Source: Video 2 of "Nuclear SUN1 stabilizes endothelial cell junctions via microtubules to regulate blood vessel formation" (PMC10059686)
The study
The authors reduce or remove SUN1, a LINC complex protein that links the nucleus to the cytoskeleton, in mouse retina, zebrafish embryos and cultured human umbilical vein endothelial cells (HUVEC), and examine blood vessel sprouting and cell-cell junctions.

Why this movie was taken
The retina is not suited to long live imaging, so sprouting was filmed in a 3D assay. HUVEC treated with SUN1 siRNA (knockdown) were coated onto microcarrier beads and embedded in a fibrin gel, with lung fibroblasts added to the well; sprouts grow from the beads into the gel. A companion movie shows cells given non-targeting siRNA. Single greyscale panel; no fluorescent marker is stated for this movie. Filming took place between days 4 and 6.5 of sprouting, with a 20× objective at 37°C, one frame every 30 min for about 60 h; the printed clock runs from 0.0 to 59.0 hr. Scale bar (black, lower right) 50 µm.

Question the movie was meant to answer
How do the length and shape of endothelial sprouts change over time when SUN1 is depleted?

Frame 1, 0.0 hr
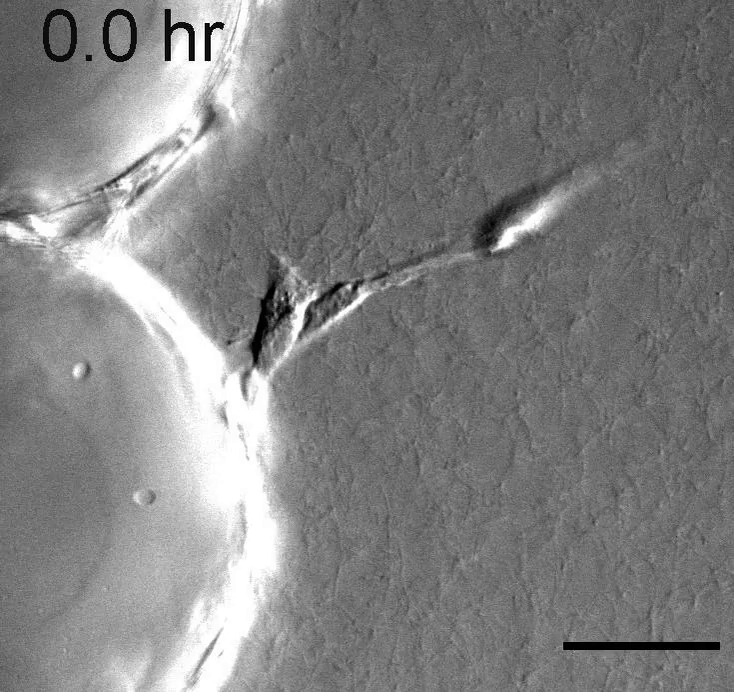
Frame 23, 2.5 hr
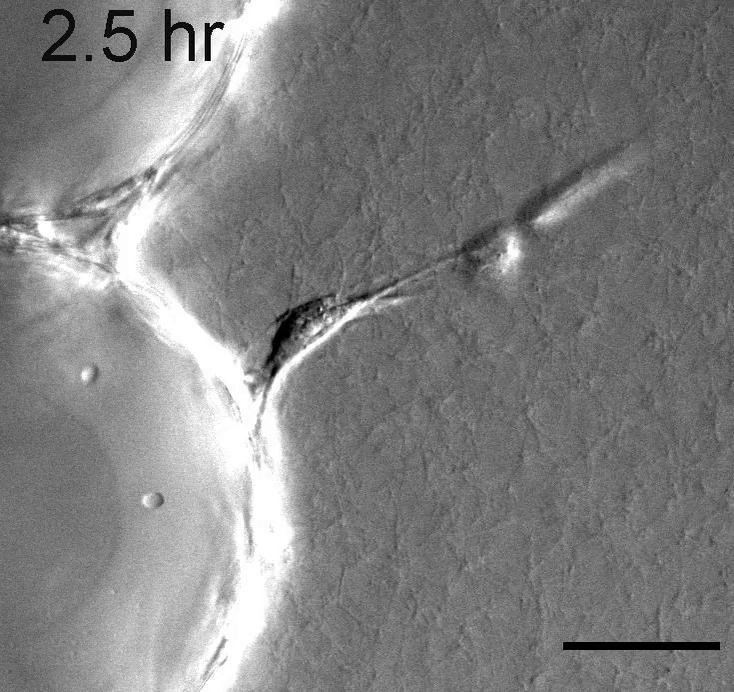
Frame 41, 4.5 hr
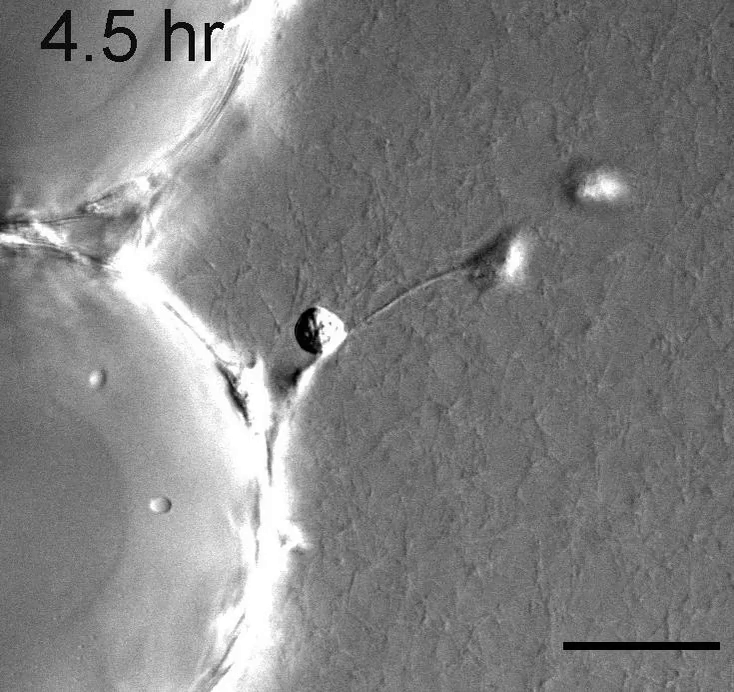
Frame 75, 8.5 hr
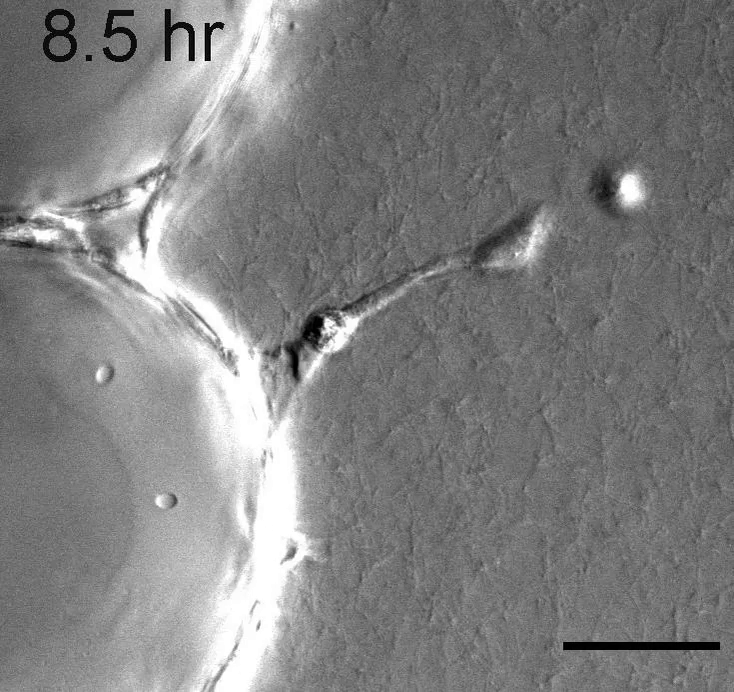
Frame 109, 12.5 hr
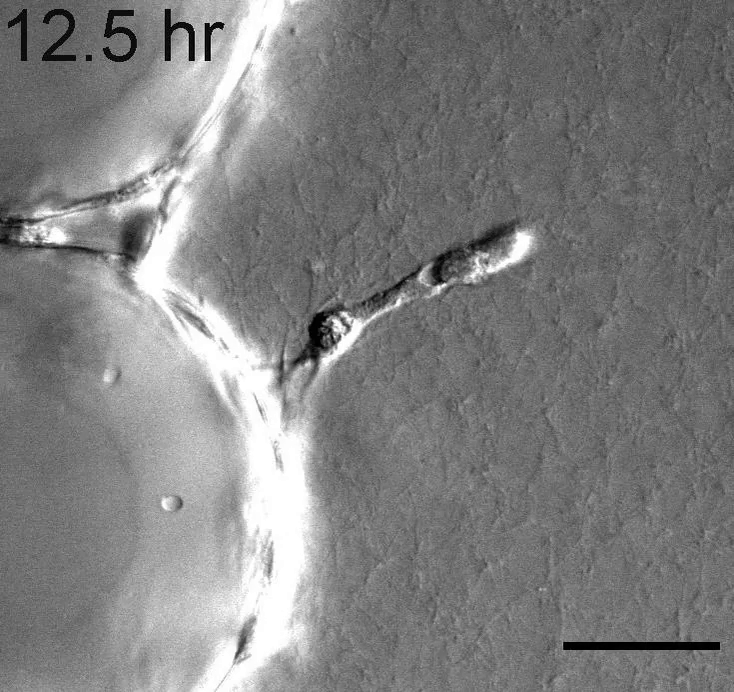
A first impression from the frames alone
Protrusion survives but ground is not kept: the sprout shortens by repeated small gains and larger losses. Seen: reach falls from near 150 µm at 0.0 hr to about 90 µm at 16.5 hr. It then collapses from about 85 to 50 µm between 20.0 and 22.0 hr, and the sprout is gone by 43.5 hr. New points form within half an hour throughout, and a new process starts at 53.0 hr. The base and the cell sheet in the cleft stay attached meanwhile, and no large piece is left in the gel at the main collapse. Established: endothelial tips retract normally, and SUN1 couples the nucleus to the cytoskeleton. Inference: the defect lies in holding an extension, through weak fibrin grip or excess pull, rather than in starting one. A failing follower cell could produce the same record.

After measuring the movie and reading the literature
SUN1-poor sprout gives up gained ground
One vessel sprout made of SUN1-depleted cells gained about as much ground as one control sprout but lost five to eight times more, a retraction the source paper already reports; why it retracts is not settled by this movie.

One sprout of SUN1-depleted endothelial cells loses its length although it keeps making new points. After removing about 14 µm of gel drift, its tip along the original axis stands at 121-128 µm at the start, 134-136 µm at 4-8 h, 78 µm at 20 h and 36-41 µm at 22 h. It has left that plane by 43.5 h. The collapse at 20.5-21.5 h is in focus and leaves bare gel, so it is not a focus artefact.

The wording needs correcting. Up to 43.5 h the depleted sprout gained 63-112 µm, close to the control's 89-102 µm, but lost 155-200 µm against 25-29 µm. Single losses are typically no larger than single gains; they are about twice as frequent, plus one collapse. This is one sprout against one.

Two things were missed. The front appears as a separate, out-of-focus body from 3 to 10.5 h and then rejoins the cell behind. At 43-44.5 h another process leaves the same base in a new direction, so the final disappearance is partly a change of course.

The cause is untested here: it needs inhibitors, rescue and traction measurements in many sprouts. Fibrin texture gives only a hint. Gel movement toward the bead was largest at 38-42.5 h, and after the stub went the gel relaxed outward by 2.5 µm near the former tip, against 0.5 µm or less in two placebo intervals. This suggests that the stub was attached and loaded. But the load had begun to ease at 39-41 h, relaxation took hours, similar smaller steps occur without a collapse, and contraction of the sheet between the beads is not excluded. The bigger 20-22 h collapse showed no relaxation clearly above placebo. So one of two withdrawals has a clear gel signal. Control gel moved too, and its late record is poor, so the pull cannot be called abnormal.

The paper already reports that depleted sprouts form but retract, in 77 depleted against 101 control sprouts, shows this movie as stills, and proposes raised RhoA activity and contractility. A review from the group repeats the link. Another group finds less traction and immature adhesions after SUN1 loss in non-endothelial cells. Matrix relaxation around retracting endothelial protrusions is known.

The finding is real in outline and already in print. What is added is a gain-loss budget and one gel relaxation from a single sprout. Fluorescent beads in the fibrin, with and without a ROCK inhibitor, would test grip against pull.

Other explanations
1. Weak fibrin grip, about 35% as a contributor. For: no clear relaxation at the larger collapse; SUN1 loss impairs adhesion maturation and traction in non-endothelial cells (PMC9157646). Against: gel displacement peaks while the stub is present and relaxes after it goes, though its source is not proven.

2. Broken cooperation between front and follower cells, about 30% as a contributor. For: the front body looks separate from 3 to 10.5 h; diffuse VE-cadherin in KD sprouts (Figure 2F-G). Against: the parts rejoin and the joined sprout still retracts; the link may be out of focus.

3. A failing or dividing follower cell, 10-15%. For: a basal cell rounds up at 4.5-5 h and stays round and granular. Against: it persists and re-spreads by about 23 h; collapse comes about 16 h after rounding. No death or division marker exists.

4. Tips leaving focus, about 10% for the whole record, below 5% for 20-22 h. For: the early tip and the 43.5-48 h process are out of focus. Against: the 20-22 h loss happens in focus with bare gel left.

5. Ordinary retraction unrelated to SUN1 in this single sprout, about 25%. About a quarter of control sprouts retract too (by eye from the Figure 2E pie).

6. Stage or gel drift: measured and removed, excluded as the main cause. For the gel-strain reading only, bead movement and contraction of the sheet between the beads remain open; bead tracking failed.

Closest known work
Nearest: PMC10059686 (source, opened). Same retraction, counted over 178 sprouts, with excess contractility proposed. Left as new: the gain-loss budget and gel movement, both from one KD sprout.
PMC11144885 (same group's review, passages opened): live imaging showed SUN1 'negatively modulates sprout retractions, suggesting that depletion leads to increased contractility'. Same inference; no gel measurement in the passages read.
PMC9157646 (opened): SUN1 depletion lowers traction and impairs focal adhesion maturation with normal adhesion to matrix proteins; non-endothelial cells, 2D. Print form of the weak-grip rival.
PMC6946139 (opened): matrix displacement followed as endothelial protrusions extend and retract, including relaxation on cytochalasin D. Same kind of relaxation, no SUN1.
PMC11711618 (opened): 3D traction microscopy of endothelial sprouts in a fibrin-based gel, displacement toward the sprout origin. Different gene.
PMC4763258 (search result only): mechanics of endothelial sprouts and matrix.

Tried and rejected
A first reading that the gel sprang back abruptly at 43 h was dropped: the series shows easing from 39 h and relaxation over about 4 h. Recoil at 20-22 h was tested and not separated from placebo. Low-threshold tip tracking picked up stray texture after about 35 h (factor 1.8), so ranges over three thresholds are given. Bead-particle tracking failed (lowest match 0.44, jumping positions), so bead motion is unmeasured. Control gel displacement became unreliable after about 35 h. Averaging frames found no link to the separated front body, which does not exclude one out of plane. Two scripts failed and were replaced.

